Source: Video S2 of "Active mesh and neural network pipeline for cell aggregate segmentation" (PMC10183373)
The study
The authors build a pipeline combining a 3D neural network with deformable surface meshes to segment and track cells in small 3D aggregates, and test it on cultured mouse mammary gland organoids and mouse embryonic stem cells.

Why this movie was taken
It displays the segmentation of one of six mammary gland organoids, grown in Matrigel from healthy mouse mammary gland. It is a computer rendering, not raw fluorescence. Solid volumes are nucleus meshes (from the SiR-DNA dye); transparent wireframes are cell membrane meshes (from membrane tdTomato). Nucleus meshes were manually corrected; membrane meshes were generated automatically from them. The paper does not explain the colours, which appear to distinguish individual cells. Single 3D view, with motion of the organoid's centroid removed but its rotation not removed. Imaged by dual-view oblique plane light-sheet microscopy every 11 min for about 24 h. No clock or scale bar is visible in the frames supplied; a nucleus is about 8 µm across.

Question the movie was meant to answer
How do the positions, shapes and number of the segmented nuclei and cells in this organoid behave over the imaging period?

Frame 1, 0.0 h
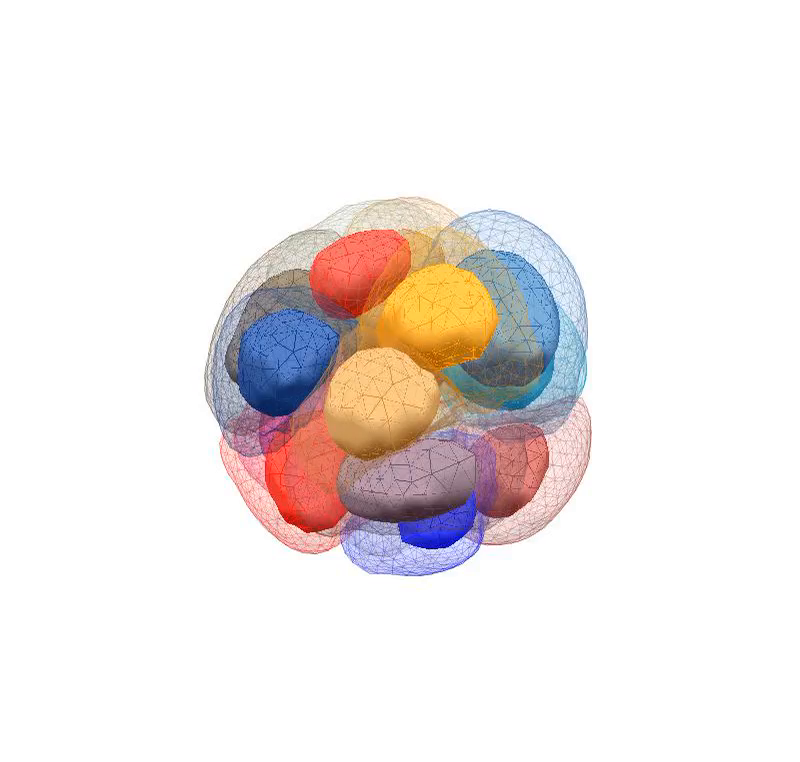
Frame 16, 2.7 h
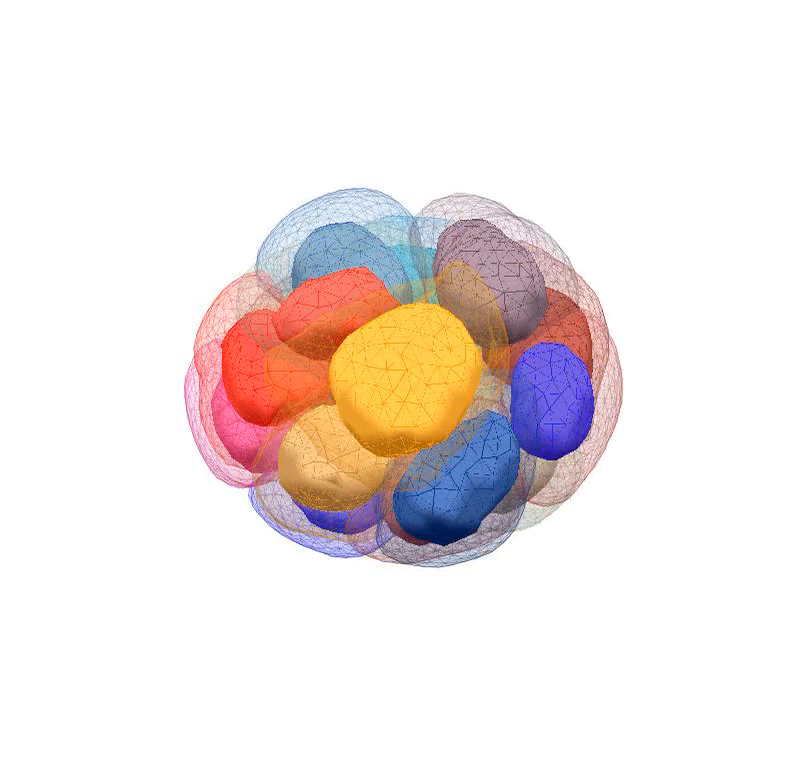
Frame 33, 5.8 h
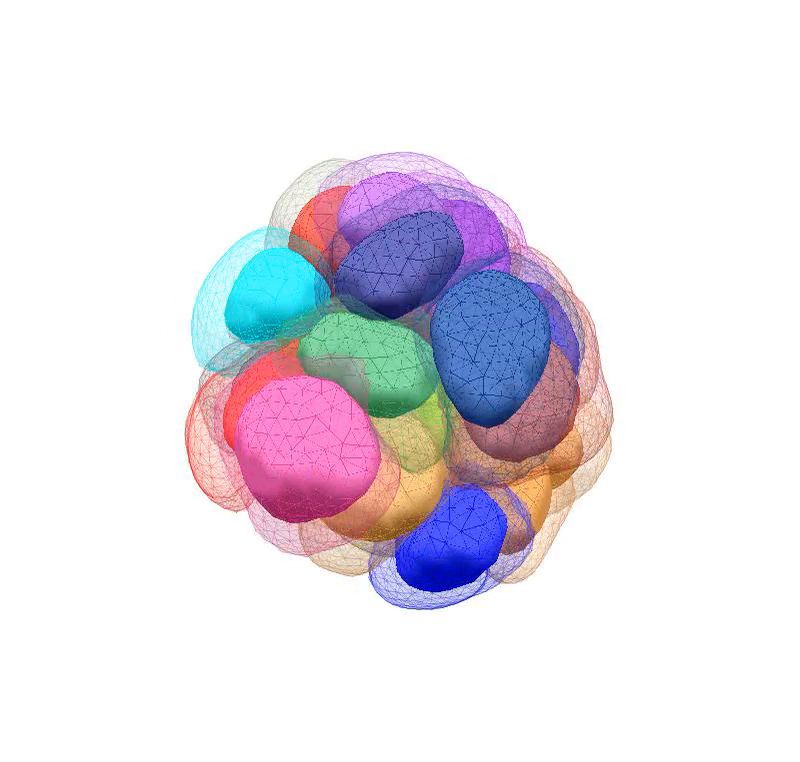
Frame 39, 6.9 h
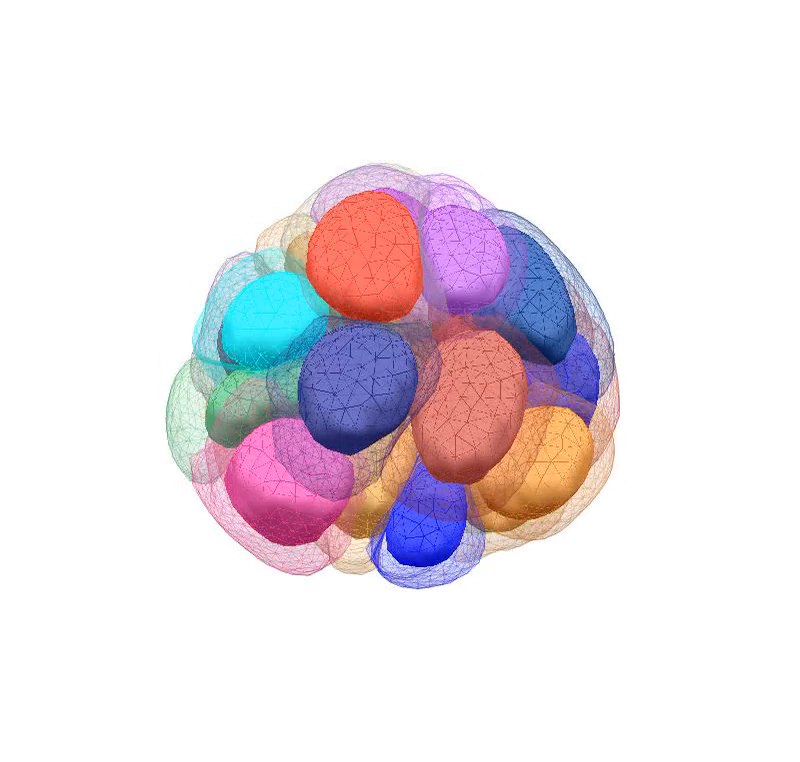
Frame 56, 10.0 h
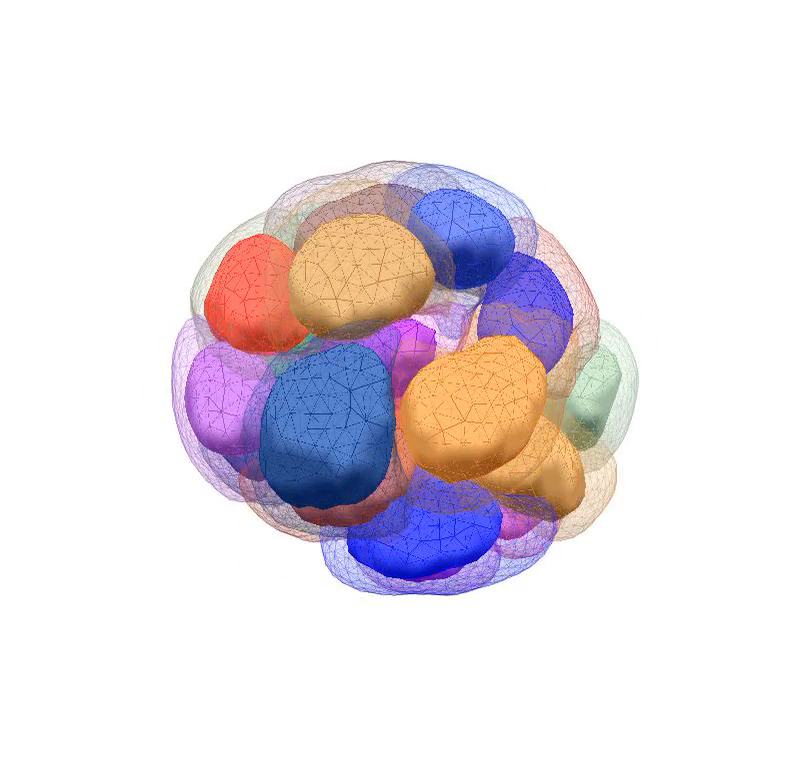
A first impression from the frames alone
The lower-pole cell leaves its pole as the turning changes regime, loops across the face and appears to be the cell that divides at 19.1 h. Frames: a cell with one label sits at or close to the lower pole through about 12.2 h. It rises to mid-face by 13.6 h, moves to the far side of the face by 14.4 h, returns to the lower pole by 14.9 h and climbs the near flank by 16.4-17.8 h. The compact mitotic-looking nucleus at 18.4 h carries the same label and position. The notes describe these episodes separately without joining them. Inference: the change from a relatively stable pole to a wandering axis coincides with this cell leaving the pole. Its departure could be a cause, a consequence or chance. Growth and cytoskeletal change before mitosis might alter its adhesion, but it leaves about 6 h before mitosis, so a direct mitotic effect is doubtful.

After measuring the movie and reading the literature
One cell's loop follows an earlier turning change
In one rolling ball of mouse mammary cells, the cell that lingers near the bottom of the view, later loops across the face and then divides is a single cell, but the ball's turning had already changed about two hours before the cell rose, so its departure is unlikely to have set off the change; whether it was carried or moved itself is unsettled.

Two tests the story needs were not done: authors' 3D tracks were unavailable, and the rotation fit was not repeated with the cell left out. What follows is one cell in one organoid.

A small mammary organoid turns in its gel while its cells change places and divide. The first reader joined several episodes into one story: a cell sits at the lower pole, leaves as the turning changes, loops across the face and divides at 19.1 h.

The cell's story largely holds. One distinctively blue nucleus is found in 93 of 105 frames of this view, hidden in frames 11-22, and in 105 of 105 of the companion rotation-following view. It stays within about 44 degrees of the bottom of the picture to 11.5 h, rises to 75 degrees by 13.6 h, falls back to 12 degrees at 15.3 h and climbs the near flank. The nucleus compacts in a rounded membrane and is replaced by two smaller ones at frame 106, matching a step in the published count.

The link to the turning does not hold. Registering successive frames on a sphere recovered known rotations. Turning is weakly coherent for the first 6 h, so there was no early stable axis; at 6-10 h it is coherent, but its axis lies 41-45 degrees from this cell. The axis has moved 57 degrees by 9.6 h and is ill-defined at 10.0 h, while the cell rises only after 12.2 h. It slides sideways along the bottom from 10.6 h, still after the axis began to move. The reader's own refutation test is therefore met.

How the cell moved is less certain. Fitted rotation explains 70% of its steps over frames 66-81, but 31% over 66-104, 15% over 81-104 and none before 66. In the rotation-following view it still moves 44 and 56 degrees in the two halves of the loop, against 55 and 77 here. That view keeps 6.9 degrees of fitted rotation per frame, so either rotation was incompletely removed or cells truly rearrange. I favour carriage at 55%.

Of two non-dividing organoids opened, S1 shows large axis turns and S4 does not. The idea that proliferating organoids hold their axis less steadily is weak: five organoids, with S8 scoring like S2.

The paper gives speeds and counts, with no axis analysis in the passages read. Persistent rotation of mammary alveoli with rare reversals is published (PMC10903482). What remains is modest: an ordinary dividing cell in an unsteadily turning organoid. No cause of the turning change was tested.

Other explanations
1. Active movement or neighbour exchange is a main part of the loop: about 33%. For: 44 and 56 deg remain in the rotation-following view; carriage explains 15% over frames 81-104 and nothing before 66. Against: 70% explained over 66-81; the S8 removal looks incomplete. A leave-one-out fit or 3D tracks would decide.
2. The cell's departure caused the axis change: about 5%. For: the sideways slide at frames 59-67 begins close to the breakdown, and the axis is poorly defined at frames 55-61. Against: the axis has moved 57 deg by 9.6 h, before the slide and before the rise, and the cell lies 41-45 deg from the measured pole.
3. Pre-mitotic adhesion loss made it leave: about 5%. For: it does divide. Against: it leaves about 6-7 h earlier. Adhesion and cell volume were not measured.
4. Identity error or shared label: about 2%. For: bounding-box tracking with manual correction. Against: one distinctive colour, 105 of 105 frames in S8.

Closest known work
Nearest opened: PMC10903482 (passages). Human mammary organoid alveoli rotate persistently at up to 1 um/min in either direction, with reversals in 5% of events (n = 20). Same: coherent turning of mammary epithelial spheres. Differs: human, collagen, mature alveoli, few reversals, no pole-cell account in the passages read. What is left as new is small: one organoid whose turning loses coherence and re-forms, with one cell's path through it.
PMC10183373: the source, opened.
Not opened, search result only: PMC4686989 (model of coherent rotation under confinement); PMC10104879 and PMC9106588 (matrix adhesion at mitotic entry); PMC9943890 (rotating T84 colonies).

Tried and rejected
Lower screen pole as the rotation pole: the axis is 41-45 deg away when turning is coherent. Carriage before frame 66: fails (r 0.16-0.36, negative variance explained). S8 as a zero-rotation control: failed as a control (6.9 against 7.8 deg per frame), so single steps are not trusted and windowed means are used. Nuclear projected area as growth: depends on viewing angle, so no volume claim. Not run: leave-the-cell-out rotation fit; S5. Searches found no paper on rotation axis and division in such organoids; the search covers titles and abstracts only.

